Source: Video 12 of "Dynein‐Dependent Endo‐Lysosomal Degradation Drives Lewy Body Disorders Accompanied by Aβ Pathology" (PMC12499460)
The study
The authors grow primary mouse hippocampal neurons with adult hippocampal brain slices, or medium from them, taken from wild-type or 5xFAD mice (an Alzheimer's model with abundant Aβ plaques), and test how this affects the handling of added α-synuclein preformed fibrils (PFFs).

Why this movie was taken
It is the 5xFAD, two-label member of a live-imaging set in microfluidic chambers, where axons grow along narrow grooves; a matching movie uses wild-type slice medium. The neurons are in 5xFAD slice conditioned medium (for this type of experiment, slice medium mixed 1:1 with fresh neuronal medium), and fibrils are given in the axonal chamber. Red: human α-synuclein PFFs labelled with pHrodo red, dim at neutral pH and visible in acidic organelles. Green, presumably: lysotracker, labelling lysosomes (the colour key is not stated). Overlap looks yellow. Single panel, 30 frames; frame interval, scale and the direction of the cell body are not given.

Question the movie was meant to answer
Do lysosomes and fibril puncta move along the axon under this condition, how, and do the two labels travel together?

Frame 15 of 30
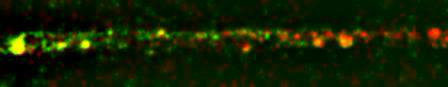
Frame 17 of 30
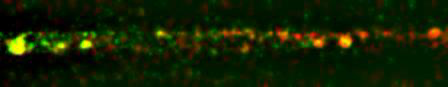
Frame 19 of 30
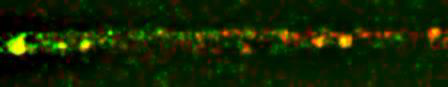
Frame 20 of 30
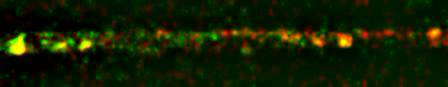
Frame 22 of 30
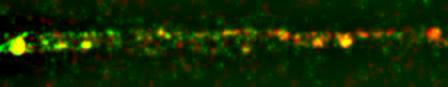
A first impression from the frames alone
Parked fibril compartments gain lysotracker without travelling. Seen: the biggest pHrodo-rich organelle goes from orange-type to clearly double-labelled at a fixed site; most of the gain comes from frame 17 on and it lasts to the end. According to the notes, lysotracker contrast roughly doubles, the surrounding axon does not brighten, and the matching wild-type organelles do not clearly do this. Known: both labels need acid, and late endosomes gain lysosomal character by fusion or further acidification. Inference: fibril-filled compartments may be maturing locally while stalled, with no need for delivery toward the soma. Clipped pHrodo in the biggest organelle hides any parallel change in that label, so further acidification and lysosome fusion cannot be separated.

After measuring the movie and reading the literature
Parked fibril clumps slowly gain green signal
In one nerve fibre kept in Alzheimer-model brain-slice medium, all five fibril-filled compartments with steady red signal that could be measured grew slowly greener in the acid-organelle channel without travelling, but dye chemistry could explain this about as well as real acidification.

What cannot be tested comes first. No movie shows pHrodo fibrils without lysotracker, laser dose is not given, and there is one axon per medium. The cause of the gain is therefore open.

The first reader did see something real. In the 5xFAD-medium axon, 9 of 16 measurable pHrodo-rich peaks gain lysotracker-channel signal, 1 loses it and 6 are flat. All 5 with steady red gain (+24 to +81), two of them clipped in red. The largest, at x345, rises from 113 to 195 while staying put. The green-only Video 11 is the same axon encoded separately and shows it too, so it is not a colour-merge effect. The neighbouring axon hardly changes. The rise is gradual: a line fits better than a step, so 'from frame 17 on' overstates the timing.

The wild-type axon differs in degree. There 2 of 17 peaks gain and 5 lose; its 6 steady-red peaks change by only +1 to +16. This is a contrast between two axons, not between two media.

Two explanations are close. Fibril-filled compartments may be gaining acid or lysosomal content where they sit. Or the red dye may slowly yield a green-emitting product, as other dyes do. For the dye: gain needs red and not pre-existing green, since green-poor red pixels gain 12.9 and green pixels with little red lose 4.7. Against the dye: the brightest wild-type compartment, similar in fitted red, gains only 7, which counts only if exposure and scaling matched. Also, green gain scales with red over the whole strip (0.18 per unit, beyond all shifted nulls), but not in unclipped pixels at x270-448 (0.03, within its null), where the big gainers lie. A uniform dye effect should show there. Focus tilt may add: 4 of the 9 gainers also brighten in red, and some left and middle objects fade.

The paper's text, Figures 1, 2, 3 and 7 and supplement legends show impaired movement and static overlap or size, not gain over time. Fig S9 could not be opened. Nearest known work describes lysosomes delivered to axonal synuclein cargo; stalled amphisomes in AD-model axons and acidification without LAMP1 fusion are also known. Gain in a parked fibril compartment would be a new case of a known kind.

Verdict: observation confirmed in one axon; local maturation cannot be told from dye chemistry.

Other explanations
1. Focus or axial drift, about 15%. For: right-hand objects rise in red (x435, x364, x388, x284) while left and middle ones lose it (x62, x86, x244-252), as a tilt would give; 4 of the 9 gainers also rise in red by 18-69; WT x386 and x307 rise in both. Against: x318 red is flat while its green peak rises about 68%; fitted widths do not change consistently; x198 and x297 gain at unchanged red.

2. Constant bleed-through of rising red, under 5% alone. For: dG tracks dR across organelles (rho 0.71; WT 0.81). Against: lowest green/red ratio in red pixels is about 0.21, so a hidden red rise of about 110 gives about 23 of the 110-unit green gain.

3. Merge, chroma or codec artefact, under 3%: the green-only file shows it. Codec noise adds scatter.

4. Global gain or display scaling, under 3%: axon and background barely change.

5. Arrival of a lysosome or second organelle: plausible for x284, where both labels rise and the red peak shifts about 2.8 px; unlikely as the common cause.

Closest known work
Nearest opened: PMC8932522 (review). It says soma-derived degradative lysosomes enter distal axons and target autophagosomes and alpha-synuclein cargo for local degradation (citing Farfel-Becker 2019, not opened). Same: fibril cargo meeting lysosomal content inside the axon. Different: delivery-based, not one parked PFF compartment followed in time. Left as new, if real: gain at fixed sites under 5xFAD medium.

PMC12499460 (source, opened): same axon; static overlap and impaired motion only.

PMC5235353 (opened): amphisomes stay stationary in hAPP axons because Abeta oligomers disrupt dynein-Snapin; no lysotracker gain at the stall site in passages read.

PMC12005423 (opened): LysoTracker typing of axonal endosomes and autophagosomes in microfluidics; synuclein overexpression merges the pathways; not gain while parked.

PMC8732932 (opened): synuclein and LC3 vesicles can acidify without LAMP1 fusion, in HEK cells and astrocytes.

PMC9118757 (opened): synuclein and Abeta assemblies cut endosome motion, Abeta oligomers cut lysosome motion; no per-organelle time course in passages read.

PMC8246296 and PMC11543600 (opened): dye blue-conversion gives false two-colour overlap; pHrodo Red not tested in passages read.

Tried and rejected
Merge or codec origin: rejected. Global brightening: rejected. Frame-wide flicker as common cause: detrended traces do not correlate between sites (-0.23 to 0.27), though P345 follows the background (r 0.61). Abrupt fusion step: not supported. Constant bleed-through alone: too small. 'Gain proportional to fibril load everywhere': put forward, then narrowed, because the slope vanishes at x270-448 in unclipped pixels and is unstable by segment; with a different baseline term, WT proximal segments also gave 0.20-0.28, while with the mean-green term WT is 0.012 there. The WT slope over the full strip, 0.032, is at the edge of its null (3% of shifts as large). 'WT organelles do not do this': only partly true, 2 of 17 rise. An earlier green-dominated test used only 35 pixels (-10); a larger set gives -4.7 (385 pixels). Limits: 8-bit, clipped, lossy, one axon per medium.

